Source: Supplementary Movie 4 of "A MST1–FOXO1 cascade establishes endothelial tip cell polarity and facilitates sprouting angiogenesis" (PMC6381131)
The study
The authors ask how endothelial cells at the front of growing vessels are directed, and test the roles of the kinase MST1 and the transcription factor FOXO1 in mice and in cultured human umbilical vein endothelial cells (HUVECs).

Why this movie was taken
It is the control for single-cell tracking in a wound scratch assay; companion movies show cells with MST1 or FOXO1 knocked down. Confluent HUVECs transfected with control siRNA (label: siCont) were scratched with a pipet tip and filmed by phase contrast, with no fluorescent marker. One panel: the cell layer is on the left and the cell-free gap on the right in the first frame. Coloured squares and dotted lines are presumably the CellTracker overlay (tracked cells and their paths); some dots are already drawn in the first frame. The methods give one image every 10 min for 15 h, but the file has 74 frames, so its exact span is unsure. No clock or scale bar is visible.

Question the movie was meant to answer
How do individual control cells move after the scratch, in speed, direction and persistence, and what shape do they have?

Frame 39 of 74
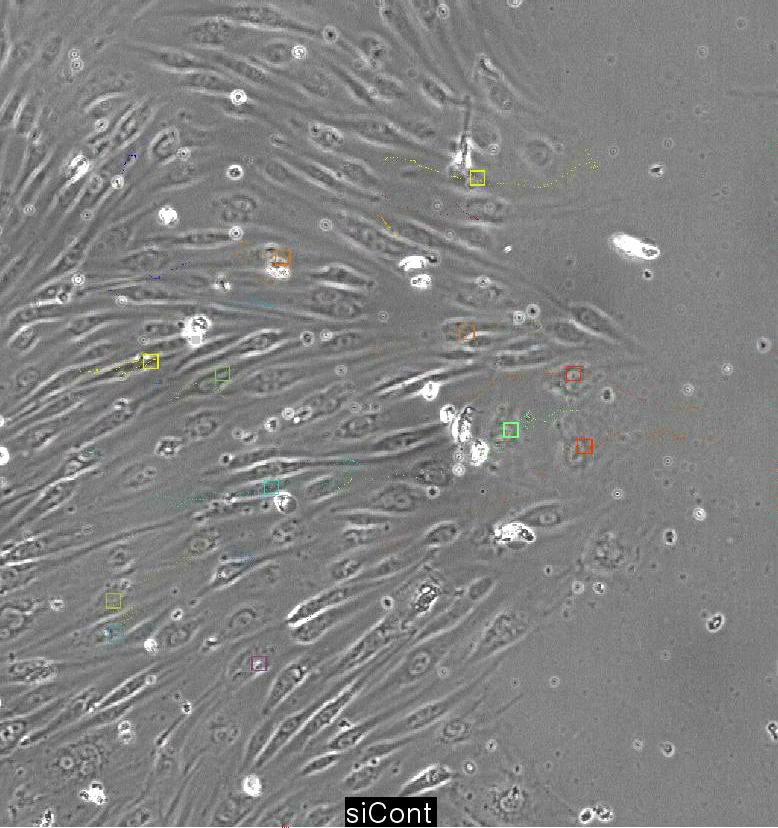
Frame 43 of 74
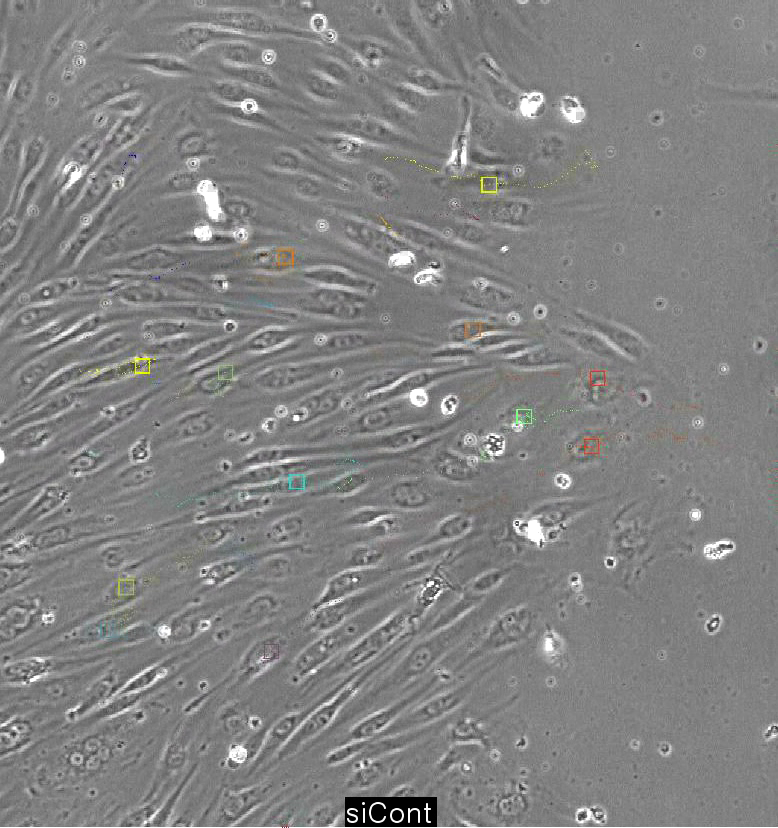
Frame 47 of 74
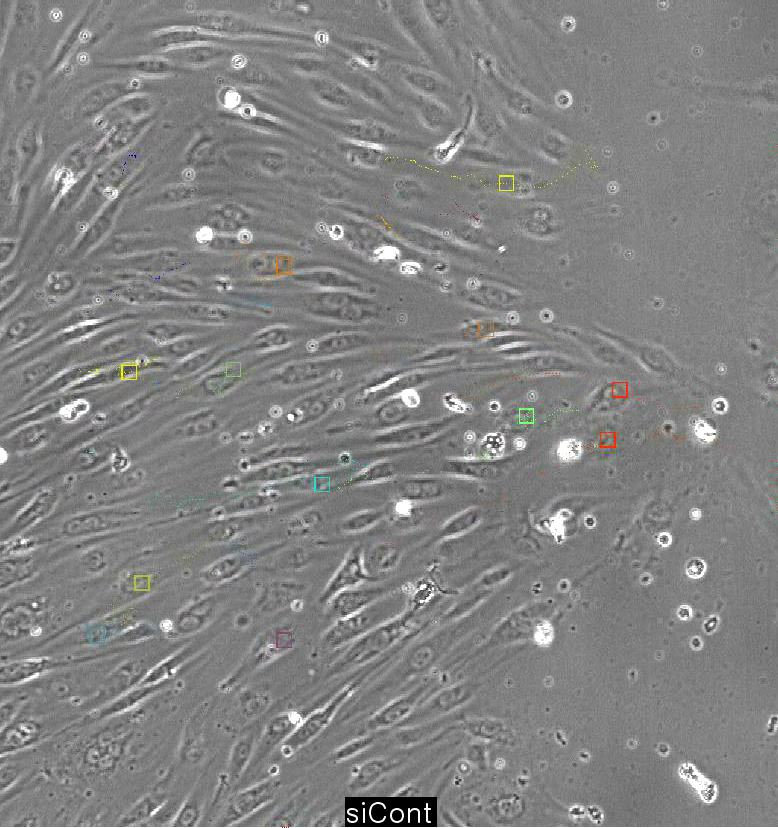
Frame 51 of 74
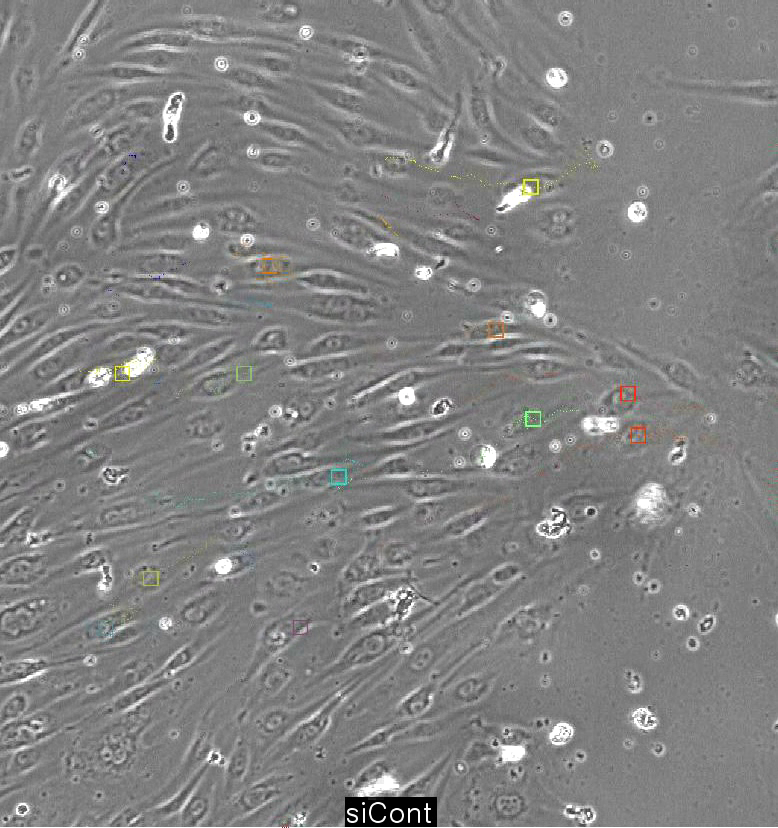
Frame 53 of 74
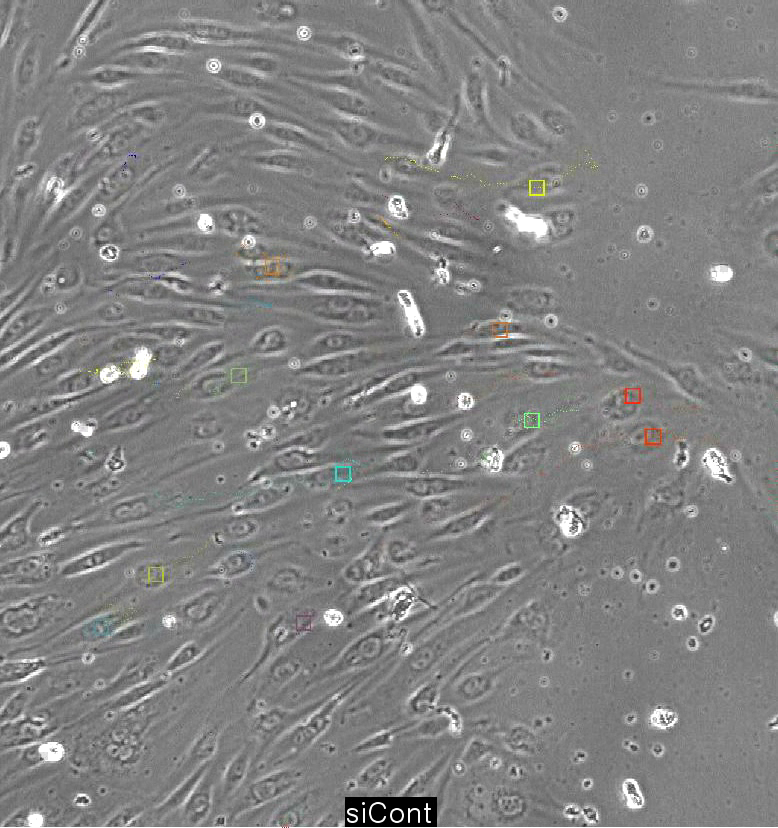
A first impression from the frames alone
The paired leaders advance in antiphase, leapfrogging each other. The notes record lead swaps singly. Read together, they form a pattern. The upper leader gains more at about 39-47 and 53-67, while the lower one almost stalls in 39-43 and 53-67. The lower leader gains more at 47-53 and 67-72, while the upper one nearly stops. Before about frame 33 the two are not clearly opposed. The alternation strengthens as they become close neighbours. Inference: they may be mechanically coupled, so one anchors while the other releases, or they may compete for the lead. Two independent start-stop cells could also produce this by chance.

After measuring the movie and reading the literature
Two front cells trade the lead once
Two neighbouring blood-vessel cells at a wound edge really did trade the lead once and back, but the later alternation seen in the movie comes from tracking boxes slipping off the cells, and one pair cannot show that the cells coordinate.

Limits first: this is one pair in one control movie. A second close control pair, labelled nuclei and any readout of force or junctions are lacking, so coupling cannot be tested.

The reader saw two tracked leaders advance in turns. The overlay boxes do this: the gap (upper minus lower) goes -23 px at frame 36, +12 at 47, -20 at 53, +13 at 67, -16 at 72. But boxes are not cells. Under them, the lower box runs 13 px ahead of its nucleus at frame 55, 18 px behind at 69, and is re-centred by 71.

I therefore picked nuclei with the outlines filled in, crops jittered and frame order hidden. One out-and-back exchange is real: upper goes 7.0 against 1.8 px/frame in 39-43, then lower 5.8 against 2.0 in 47-53, with lead changes near 41 and 50-51. The second is not: in 53-67 the two move at 3.9 and 3.4, and at 67-69 the boxes put the upper cell ahead while the nuclei put the lower one ahead. The lower nucleus is faint in frames 62-67.

Is the real part more than chance? Against my preference for chance, blind nuclei are anticorrelated beyond phase-randomised surrogates: r=-0.53 (p=0.04) at 30 min and -0.74 (p=0.02) at 50 min; boxes alone give p of 0.11-0.13. These p values are uncorrected, for a pair and period chosen because they looked opposed. Splitting shows where the signal lies: frames 37-53 give -0.75 and -0.95; frames 55-73 give -0.16 and +0.03. The cells visibly share a border in the second period, which speaks against alternation growing with contact (inference). Non-blind picks are mixed there (r -0.35 and -0.71). The blind swap count is ordinary for independent walkers (P about 0.25), whereas the box count is not (P=0.016 over 5 px, 0.001 over 10 px), but it includes slipped boxes.

None of 7 other close pairs, all in knockdown movies, is in significant antiphase. Flow tracers in the untracked control movie show none either, but that test is weak.

The paper plots population speed, displacement and persistence (Fig. 7) and draws these two paths (Supplementary Fig. 8c), without pair timing. Endothelial overtaking is known in sprouts (PMC6594931), and models produce it from random walks (PMC4654812).

Verdict: one real exchange of lead, a false repeat from tracking, cause untested; independent motion most likely (about 80%).

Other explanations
1. Mechanical coupling (one anchors, one releases): about 12%. For: blind-nucleus r and p above. Against: one exchange, no antiphase during visible contact, 0 of 7 other pairs. No force, junction or lamella signal; thin contacts before f50 cannot be excluded in phase contrast.
2. Competition for the lead (Notch-type): about 5%. For: overtaking is known in sprouts (PMC6594931). Against: no marker; models give it without signalling (PMC4654812).
3. Pure box artefact with no real swap: about 3%. Against: early swaps seen in blind nuclei and in a flow tracer run on outline-filled frames, with upper ahead by f44. That tracer lost the lower cell after f50.
4. Drift or dropped frames: excluded as sole cause; shared by both cells, so they push r upward.

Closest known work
Nearest opened: PMC6594931 (passages). Endothelial cells in mouse aortic sprouts overtake each other, tip cells are replaced several times in 36 h, and an attraction model fits cells passing each other. Same: neighbouring endothelial cells swap the lead. Differs: 3D sprouts, not a flat HUVEC scratch; no speed antiphase in the passages read. Left as new: one out-and-back lead exchange between two HUVECs at a scratch front, n=1, cause unknown.
PMC4654812 (opened, passages): overtaking arises from biased random walks in models without Notch; supports chance.
PMC4776176 (opened, only header and abstract passages returned): endothelial leader cells; no leapfrogging in what was read.
PMC6110746 (not opened, abstract only): followers select epithelial leaders.

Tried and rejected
My first reading, that the antiphase is mostly artefact plus chance, was too strong: blind nuclei kept and strengthened the overall negative r, so interpretation is now 'cannot tell'. My first nuclear swap count (1) missed the f41 swap because the window began at f39; over f37-73 it is 2.
Texture centroid: noisy for the faint lower nucleus; 4 swaps over 5 px, r -0.21 to -0.33, and +0.33 at 10 min. Kymographs: lower cell blurred. Flow tracer: lost the lower cell after f50. Circular shifts: too few independent shifts. Non-blind late half is mixed: f53-73 r -0.32 (p 0.18) and -0.81 (p 0.04); f55-73 -0.35 (0.19) and -0.71 (0.08). Before f37 boxes give -0.24 (p about 0.3); non-blind nuclei -0.25 and -0.71 (p 0.34, 0.14). The test recovers a planted antiphase swing of 4-8 px (r -0.63, -0.92).
Not possible here: a second close control pair with labelled nuclei, VE-cadherin block, force or junction imaging.

